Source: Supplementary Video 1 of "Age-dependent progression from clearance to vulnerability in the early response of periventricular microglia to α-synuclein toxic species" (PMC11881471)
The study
The authors examine how microglia, the brain's resident immune cells, from mice of different ages respond to aggregated forms of alpha-synuclein, a protein that accumulates in Parkinson's disease. They use injections into the mouse brain ventricle and cultured cells.

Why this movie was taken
It is a live-imaging test in pure cultures of primary mouse brain microglia. Cells were incubated for 30 min with LysoTracker Deep Red, a dye for acidic compartments such as lysosomes (shown in blue). Pre-formed fibrils (PFFs) of recombinant mouse alpha-synuclein, tagged with Alexa Fluor 555 (red in the paper's figures), were then added at 1 µg/ml and imaging began immediately on a confocal microscope. Red and blue signal in the same pixels looks magenta. Single panel. The methods give one image every 5 min for 30 min; the file has 8 frames with no printed clock, so exact frame times are unsure. No scale bar is visible. Mouse age and genotype are not stated for this movie.

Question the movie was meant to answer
Does PFF signal appear in the cell during imaging, and where is it relative to the LysoTracker signal?

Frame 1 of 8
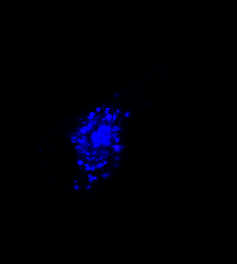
A single microglial cell is at the start of its encounter with alpha-synuclein fibrils, and its acidic compartments are already loaded with LysoTracker. Microglia clear debris and protein aggregates by engulfing them at the plasma membrane. The cargo then normally passes through endosomes or phagosomes that acidify as V-ATPase pumps in protons, and these fuse with lysosomes, where proteases attack it. LysoTracker is a weak base that is trapped where pH is low, so it reports acidity, not digestion, and it also marks late endosomes.

The cell holds dozens of separate acidic vesicles of varied size around one dense pool. Beside this crowd lies a large, smooth oval that excludes the dye and has a faint rim, almost certainly the nucleus. The pool sits against its flank, where microtubule motors probably gather lysosomes near the centrosome, which is not labelled. A faint haze leaves the opposite side of the cell, probably a process, so the crowd's outline is not the cell's edge.

The experiment asks whether tagged fibrils enter and reach these compartments. No distinct fibril puncta are visible yet. A few of the outer vesicles carry a very faint signal in the fibril channel, while the equally bright central pool carries none. That argues against simple dye bleed-through and leaves the very first uptake or autofluorescence; I treat this as the baseline.

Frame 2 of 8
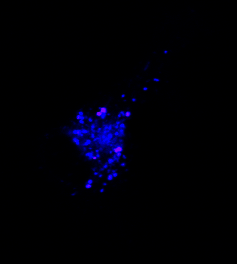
The microglial cell has now taken up alpha-synuclein fibrils, and they already sit in acidic compartments: distinct PFF signal fills several large LysoTracker vesicles at the rim of the vesicle crowd, with weaker signal in others. The strongest appear close to vesicles that were faintly positive before, so part of that baseline signal was probably early uptake. Bleed-through remains unlikely, because the densely acidic central pool shows almost no PFF signal. Fibrils were probably engulfed at the surface into endosomes or phagosomes that either acidified within minutes or fused with existing acidic vesicles; one image per interval cannot separate these. Some loaded vesicles lie along the cell's smooth side away from the nucleus, others near the nucleus or the base of the process, so position alone does not tell how recently the cargo entered. No clear PFF puncta appear without LysoTracker, so any earlier, non-acidic stage was too brief or too dim to catch.

The central pool has become looser and dimmer, and a line of small acidic vesicles without distinct PFF now runs out along the process, which was only a faint haze before. Vesicle transport along microtubules could explain both, but so could a focus shift, since the process haze has brightened too.

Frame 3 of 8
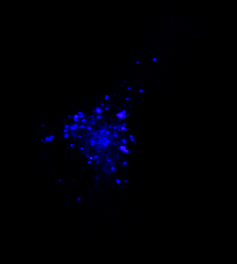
The microglial cell keeps its fibril cargo in acidic compartments, and uptake shows no visible net gain over this interval. PFF signal persists in a few LysoTracker vesicles and one small punctum, most of them close to where loaded vesicles lay before, but the total has fallen by about half. Still no clear PFF appears outside acidic compartments. A focus shift is the likeliest reason: the pool is hazier, the thin process and the cytoplasm beyond the nucleus have brightened, and acidic vesicles now show over part of the nuclear oval. Dilution by fusion with fibril-free lysosomes or bleaching could add to it. It is not evidence of digestion, since in other primary microglia PFFs were lost with a half-life of about 6 h (PMC12758206).

Acidic vesicles look more widely spaced, and several now lie around the far side of the nucleus. They show that a thin layer of cytoplasm surrounds it, so neither cell spreading nor a burst of kinesin-driven outward transport is needed to explain them. The central pool remains nearly free of PFF, so no inward delivery of cargo is seen. Vesicles in the process have changed positions, suggesting active traffic, but individual ones cannot be matched between frames.

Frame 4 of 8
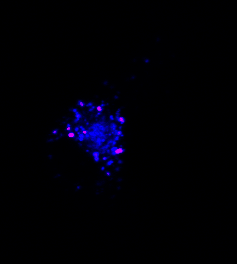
The microglial cell now holds much more visible fibril cargo, and nearly all of it lies in acidic compartments. Total PFF signal is between four and five times that of the last frame and about twice the earlier peak. It has brightened in about half a dozen vesicles and appears more weakly in several others, now including a group at one pole of the nucleus. Continued engulfment, with endosomes repeatedly delivering to the same lysosomes, would concentrate fibrils this way. Refocusing probably adds to the jump, because the pool has sharpened and the haze in the process has faded, but a level above the earlier peak favours real accumulation. The recovery also makes bleaching or dilution a less likely cause of the earlier dimming.

In the largest cluster, on the cell's side away from the nucleus, PFF fills one part while the adjoining part carries only LysoTracker, suggesting docked but unmixed vesicles or fibrils clumped inside one compartment. One PFF-rich vesicle now lies beside the central pool, possibly through dynein transport, but the pool itself remains almost fibril-free.

The acidic vesicles are packed more closely and those in the process have faded. The dark nuclear oval is clear again beside them, so the earlier scatter was probably a different focal level rather than the cell spreading and contracting.

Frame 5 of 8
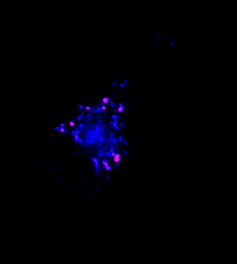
The microglial cell keeps its fibrils in acidic compartments, and the cargo is now reaching more of them, though the gain, about a third, is smaller than in the last interval. PFF signal has strengthened in the acidic vesicles at the end of the cell body away from the process, where elongated compartments, one of them lying along the nucleus, now hold patchy PFF. Fresh endocytic delivery or exchange between touching vesicles could both do this, and the patchiness suggests clumped fibrils or several docked vesicles.

In the largest cluster, the adjoining LysoTracker-only part is no longer distinct and PFF fills nearly the whole compartment. The two may have fused, or the fibril-free vesicle may have moved away.

No bright PFF vesicle now sits beside the central pool, so the previous hint of dynein-driven delivery has not held up. The cargo instead rings the pool, in the outer part of the vesicle crowd and at the nuclear pole. The pool looks hazier, perhaps from a focus change, while acidic vesicles without visible PFF have reappeared in the process, consistent with continuing traffic there.

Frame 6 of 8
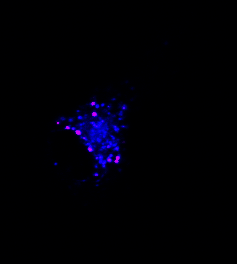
The microglial cell is redistributing its fibril-loaded acidic compartments more than adding to them: total PFF signal is slightly lower, but much more of it now lies against the nucleus. Several PFF-rich vesicles line the curved nuclear border in a row, so about 40% of the strong PFF area lies close to that border, against about 15% in the last frame; the acidic vesicles as a whole have hardly shifted toward it. The concave edge is therefore the side of the nucleus, not a retracting cell margin. Inward dynein transport could bring cargo there, as could vesicles already at the nuclear pole sliding along it; the long interval prevents a choice.

One large PFF-rich vesicle also lies nearer the central pool. The pool is better resolved, with only faint PFF spots, so bulk delivery there is still not shown.

The elongated, patchy compartments at the end of the cell body have given way to rounder vesicles, mostly with weak PFF, perhaps by separating or moving out of focus. The largest PFF cluster now has two distinct lobes, which weakens the complete-fusion reading and favours docked vesicles.

A dim PFF punctum at the cell's edge away from the nucleus has little LysoTracker, making it a candidate for newly bound or pre-acidic cargo, though it is near the detection limit.

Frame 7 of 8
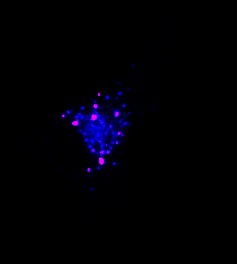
The microglial cell shows its highest fibril signal so far, up by about half over the last frame, and the cargo is becoming more concentrated in a few large acidic compartments. PFF is brighter and broader at the nuclear pole, beside the central pool and at the end of the cell body away from the process. It has also appeared or strengthened in several small vesicles on the side away from the nucleus. Continued endocytic delivery plus fusion among loaded vesicles would explain both. The two-lobed cluster, which had stayed in nearly the same place for several frames, has left it; the large compartment at the end of the cell body may be that cluster, moved and compacted, but the long interval leaves this unproven. Brighter signal also makes vesicles look larger.

In a compartment near the base of the process, PFF fills only part of a wider LysoTracker area, consistent with clumped cargo inside an acidic lumen. By contrast, a small bright PFF punctum just outside the vesicle crowd has almost no acidic rim and could be cargo at an early stage.

A PFF-rich vesicle now touches the pool's margin, strengthening the case for some inward movement, yet the pool's interior stays nearly fibril-free. The dim, LysoTracker-poor punctum is gone; a PFF vesicle with strong LysoTracker lies nearby, so it may have acidified, but the match is a guess.

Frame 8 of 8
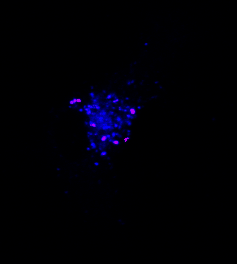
The microglial cell ends the movie with its fibrils still mainly in acidic compartments, but the concentration into a few large ones seen last time has not lasted. Total PFF signal has fallen by about half and sits in moderate-sized vesicles; the large compartments at the end of the cell body and beside the central pool are no longer seen. Near the nuclear pole, three touching PFF vesicles form a row, which suggests clustering or docking without full mixing. The nucleus and the whole vesicle crowd have shifted together by about a fifth of the nucleus's length, through cell or stage movement, and the thin cytoplasm has brightened as it did during the earlier PFF dip. A change of focus is therefore the likeliest cause of the drop; fission or transport could contribute, and digestion is not shown.

At the edge away from the nucleus, a jagged PFF clump lacks the LysoTracker halo of most other vesicles. It may be a surface-bound or newly engulfed aggregate. The acidic signal drawn within it is weak evidence either way, because this movie's limited colours pair nearly all distinct PFF with strong LysoTracker.

One PFF vesicle lies at the pool's margin facing the nucleus, but the pool's interior stays nearly fibril-free. Faint acidic vesicles reappear in the process and in thin cytoplasm beyond the nucleus. Overall, the movie supports rapid delivery to acidic compartments; it cannot tell whether fibrils are degraded.

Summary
Microglia engulf protein aggregates and normally pass them through endosomes or phagosomes that acidify and fuse with lysosomes. LysoTracker reports the acidity of these compartments, not digestion. Assuming 5 min intervals (exact times are unsure), this cell began with many acidic vesicles crowded around a dense pool beside its nucleus, with only trace PFF signal (frame 1, about 0 min). By frame 2 (about 5 min), several large acidic vesicles contained PFFs. Total signal halved in frame 3 (about 10 min), rose four- to fivefold in frame 4 (about 15 min), stayed high through frames 5 and 6, peaked in frame 7 (about 30 min), and halved again in frame 8 (nominally 35 min, though the methods state 30). Both dips coincide with brighter thin cytoplasm, so focus probably explains much of them; the rise across frames 2, 4 and 7 is better evidence of accumulation. Continued endocytosis and exchange among vesicles probably built up the cargo. Loaded vesicles changed position, consistent with traffic, and many lined the nucleus in frame 6, while the pool's interior stayed nearly fibril-free. No frame shows engulfment itself or demonstrates fibril breakdown.

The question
Yes: PFF signal appears during imaging, mostly overlapping LysoTracker. Distinct signal is absent in frame 1, present from frame 2, and strongest in frames 4 to 7. Strong signal occupies a minority of resolved acidic vesicles, roughly one in seven in frame 2 and two in five in frame 7, often only part of each. Exceptions are a dim, LysoTracker-poor punctum in frame 6, a small punctum with almost no acidic rim in frame 7 and a jagged clump without a clear halo in frame 8. The movie answers clearly for appearance in this one cell, but only partly for true lysosomal delivery. LysoTracker also marks late endosomes, stacked vesicles could overlap, and no fibril-free or single-dye control is shown. The file's few colours also pair nearly every distinct PFF level with one strong LysoTracker level, so overlap is best judged from the acidic halo around each punctum, not measured inside it. Rate, degradation and age effects are not addressed.

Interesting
First, fibrils load only some acidic vesicles and largely spare the central pool (frames 4 to 8). Recent cargo may enter a distinct, fusion-ready subset. In other cells, perinuclear lysosomes are more acidic and less mobile than peripheral ones (PMC12864862), so the pool may exchange little. The pattern is fairly certain, its cause is not. Pulse-chase imaging with EEA1, Rab7 and LAMP1 markers could test this.

Second, the nucleus shows by exclusion in every frame as a smooth, vesicle-free oval with a faint rim and scattered vesicles around it. The share of strong PFF area close to it rises from about 15% in frame 5 to about 40% in frame 6, then falls to about 25% and 15%. The oval's identity is fairly certain; whether the rise is dynein-driven or chance movement is not. A nuclear dye, a membrane dye and faster imaging would decide.

Third, the acidic pool becomes dimmer and looser from frame 1 to 3, then partly recovers in frames 4 to 7 before dimming again. The reversals favour focus over steady bleaching, although some dye loss may add to it. PFFs can impair microglial acidification by disrupting V-ATPase assembly (reviewed in PMC13760137), but this movie does not show that. Z-stacks with LAMP1 and a ratiometric pH probe, with fibril-free and monomer controls, could separate these.

